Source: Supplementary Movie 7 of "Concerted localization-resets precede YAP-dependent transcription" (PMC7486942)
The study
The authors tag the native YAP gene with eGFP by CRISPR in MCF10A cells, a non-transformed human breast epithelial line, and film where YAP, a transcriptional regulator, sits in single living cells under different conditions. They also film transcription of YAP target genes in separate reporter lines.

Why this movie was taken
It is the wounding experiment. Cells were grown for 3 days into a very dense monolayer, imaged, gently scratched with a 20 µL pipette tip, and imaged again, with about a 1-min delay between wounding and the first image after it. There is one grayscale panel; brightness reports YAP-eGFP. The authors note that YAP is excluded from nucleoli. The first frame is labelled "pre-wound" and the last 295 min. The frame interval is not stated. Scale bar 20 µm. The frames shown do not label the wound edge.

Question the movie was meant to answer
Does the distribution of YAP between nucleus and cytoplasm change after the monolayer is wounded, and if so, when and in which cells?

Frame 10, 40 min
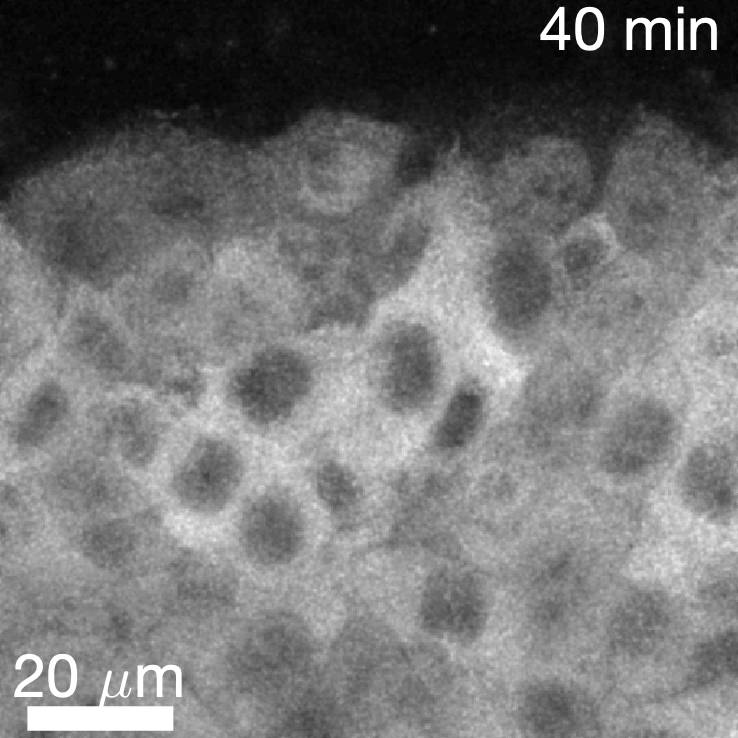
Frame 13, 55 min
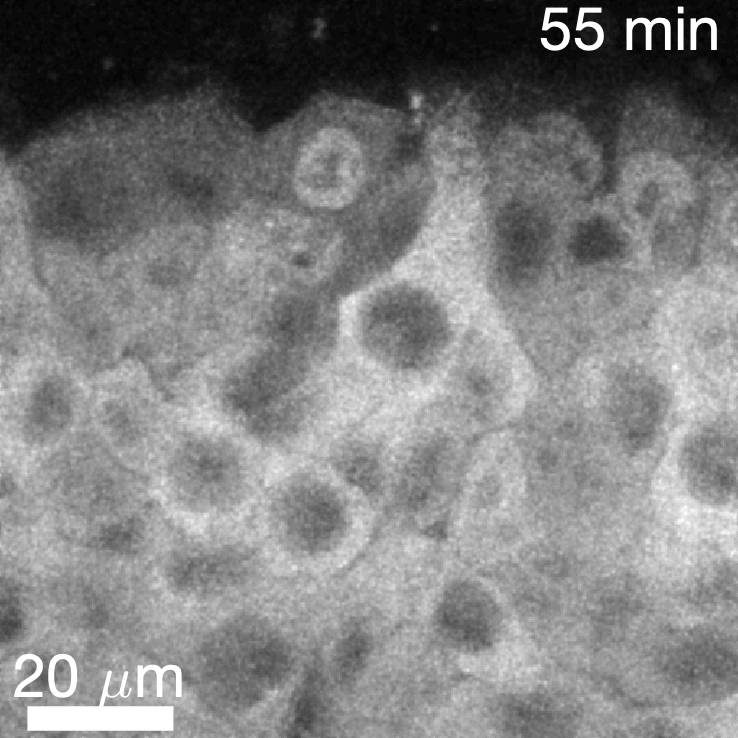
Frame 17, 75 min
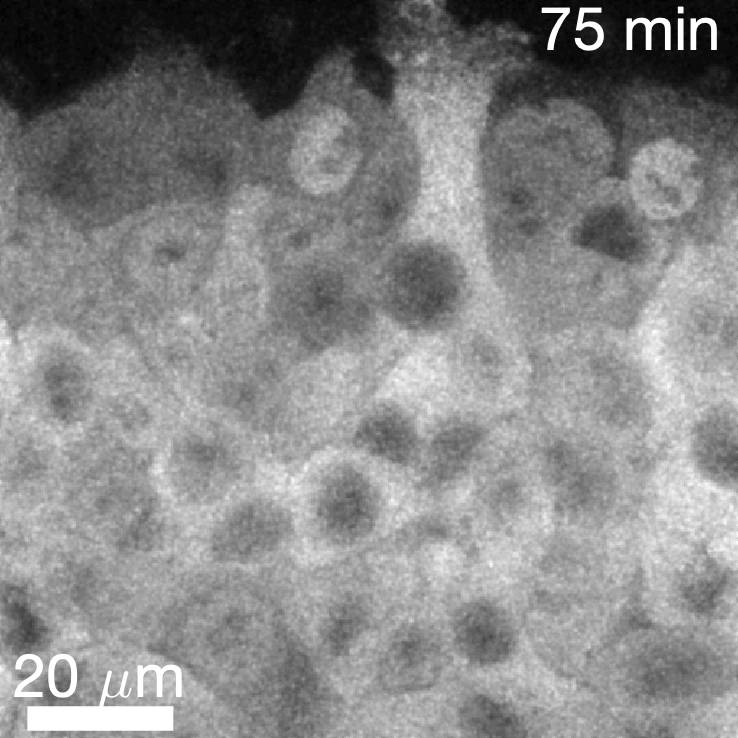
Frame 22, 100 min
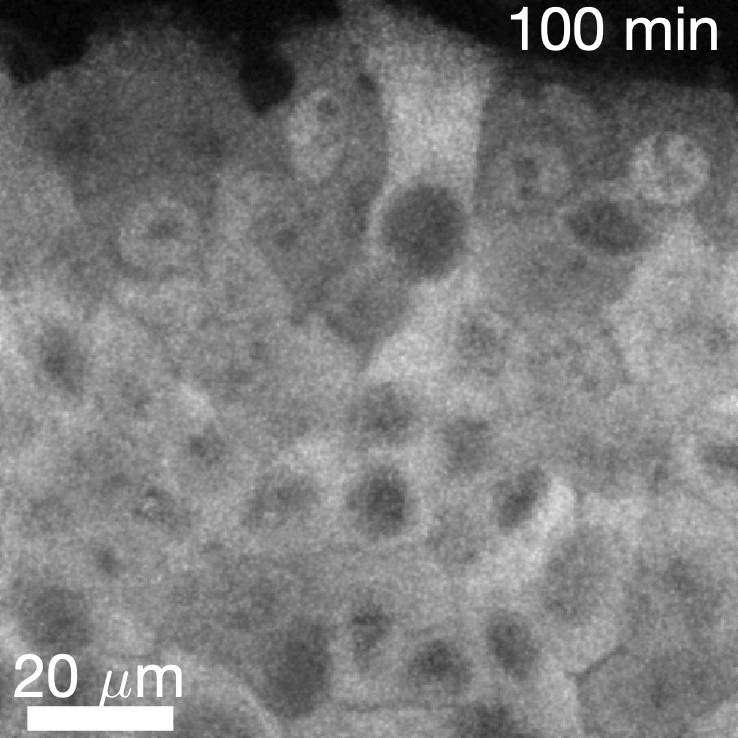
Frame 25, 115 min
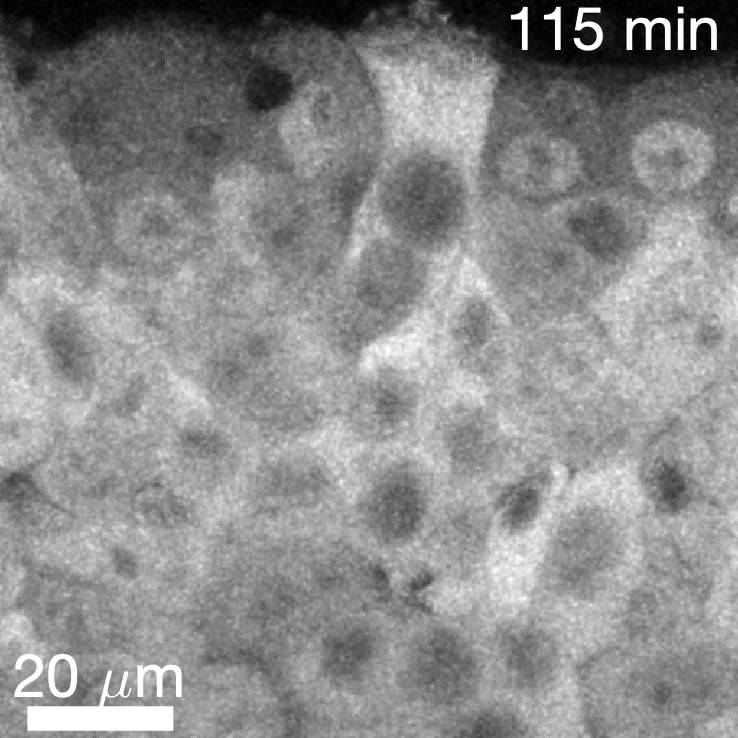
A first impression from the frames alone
The most protrusive cell never concentrates YAP in its nucleus. Frames: this cell extends a long process, forms a broad ruffle and carries its nucleus forward, yet the nucleus stays dimmer than the cytoplasm from 25 to 295 min while slower edge neighbours become YAP-rich. Established: spreading and free space usually favour nuclear YAP. Inference: strong LATS activity, a thick low-tension cell body, or cytoplasmic YAP binding capacity may uncouple leader-like migration from YAP entry. This is one cell.

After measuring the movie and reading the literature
One protruding wound cell without nuclear YAP recovery
In one wounded sheet, one bright cell that started with its nucleus behind the front row pushed to the front about twice as fast as its neighbours while its nucleus held about half as much YAP signal as its cytoplasm, although YAP was nearly even in the first minute and the contrast with its neighbours later faded.

The claim rests on one cell in one movie. Height, a population of protrusive cells, and LATS or force readouts would be needed to explain it; none exists in these files, so cause stays untested.

When a dense epithelial sheet is scratched, edge cells are expected to spread and move YAP into their nuclei. One bright cell seems to break that rule. Tracked by hand, its nucleus stays at 0.44-0.67 of its frontal cytoplasm from 25 to 295 min. Its tip advances 22-24 um in the first hour against 7-12 um at nine other edge positions, and its nucleus travels 37 um in all. At 105 min it is the only one of four scored edge cells with a ratio below 1. Its left neighbour peaks at 1.44 and its right at 1.29. That core is sound.

Several measurements narrow it. At 0 min the cell's ratio was 0.82-0.84, against 0.57-0.65 in six deeper cells, falling to 0.5 by 20 min; the published 1-min panel agrees. It seems to have joined the paper's first rise and depletion and missed only the recovery. Its ratio was ordinary among scored cells: 4th lowest of 14 at 20 min and 6th of 12 at 295 min, though lowest of 11 at 105 min. The neighbours' lead was temporary: only one of three exceeded 1 at 240 and at 295 min, when the far-left one (0.69) matched this cell (0.67). Late nuclear brightness is similar in all, 93-114 here and 82-98 next door; what differs is the cytoplasm.

The reading I favour is that a tall, crowded cell was squeezed into a gap and kept its crowded-cell YAP state. Its column shape and round nucleus fit. Bright cytoplasm goes with low ratio in three of four frames, but that link is partly built into the ratio and fails significance at 295 min. Published monolayer work ties YAP to density and nuclear shape. Against it, the cell stayed at the edge over 2.5 h without recovering. Thin neighbours may have optically inflated ratios, but at 80 min the left nucleus was truly brighter, 159 against 93.

Fig. 4a shows this cell without comment, and the passages I read quantify no wound cells. By eye its '200 min' panel matches the movie at 95-105 min, so timing needs checking. The nearest precedent besides the source is engineered: low-YAP endothelial cells taking peripheral positions. What is new is one unperturbed cell: a lead, not a rule. 3D imaging of many edge cells would decide it.

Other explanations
(a) Optical, about 0.25 as main cause of the contrast with neighbours (untested): a confocal section through thin edge cells averages lamella with medium, lowering C and raising N/C. For: late nuclear signals are equal while cytoplasms differ about two-fold. Against: at 80 min the left nucleus is 1.7-fold brighter absolutely, and exclusion inside this cell is plain.
(b) Cell-specific strong LATS activity, sustained calcium response or cytoplasmic retention that truly separates migration from YAP entry: about 0.12, untested. For: exclusion persists during protrusion; the paper shows thapsigargin-induced depletion is blunted in LATS1/2 knockouts (Fig. 4e,f). Against: thapsigargin-treated cells mostly recover in about 1-1.5 h (Fig. 4b); no readout here.
(c) Higher YAP-eGFP expression: about 0.05; could explain brightness, not a low ratio.
(d) Tracking error: about 0.03. Nucleus followable at 5-min steps; from about 200 to 270 min a dark cell presses on its rear and partly overlaps it, so only the front lobe was measured.

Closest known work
Nearest: PMC7486942 (source; opened): same cell, same sheet, same three-phase response; left as new is only that this one protruding cell misses the recovery.
PMC11112125 (opened): endothelial scratch wounds, YAP N/C highest at the migration front at 4 h, fixed cells, no per-cell protrusion link. DLC1 overexpression lowered nuclear YAP, yet those cells mostly took peripheral positions in mosaic spheroids: a precedent for low nuclear YAP with a forward position, but engineered.
PMC11423809 (opened): YAP in MCF7 and C26 monolayers follows cell density and also nuclear shape; supports the geometry reading; no leader analysis in passages read.
PMC8767199 (opened): live mouse embryo, persistent migration of nuclear-YAP cells, the opposite association.
PMC10176910 (opened, passages only): optogenetic YAP and wound healing rate; passages did not score edge cells.
PMC6110746 (title and abstract only): followers elect leaders mechanically; no YAP in abstract.

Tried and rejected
Saturation and duplicate frames: none. Dips at frames 22, 46 and 59 lower nucleus and cytoplasm together. Post-wound frames have lower contrast than the pre-wound frame (0.05 vs 0.11), so haze may raise all post-wound ratios; pre-wound N/C 0.20 (12 hand-picked dark nuclei) is not directly comparable. The first post-wound frame is the blurriest-looking, so the 0 min value is least certain, though six deep nuclei in the same frame read lower. Offsets 0-40 do not bring N/C to 1. Fixed-position deep-cell values at frame 8 (0.64-0.95) discarded because cells had moved. Deep nuclei for ranks were picked by eye and favour visible dark ones, so ranks are approximate. Fig. 4a could not be registered in pixels. Seven searches found no paper on YAP-excluded protrusive leaders within that index.

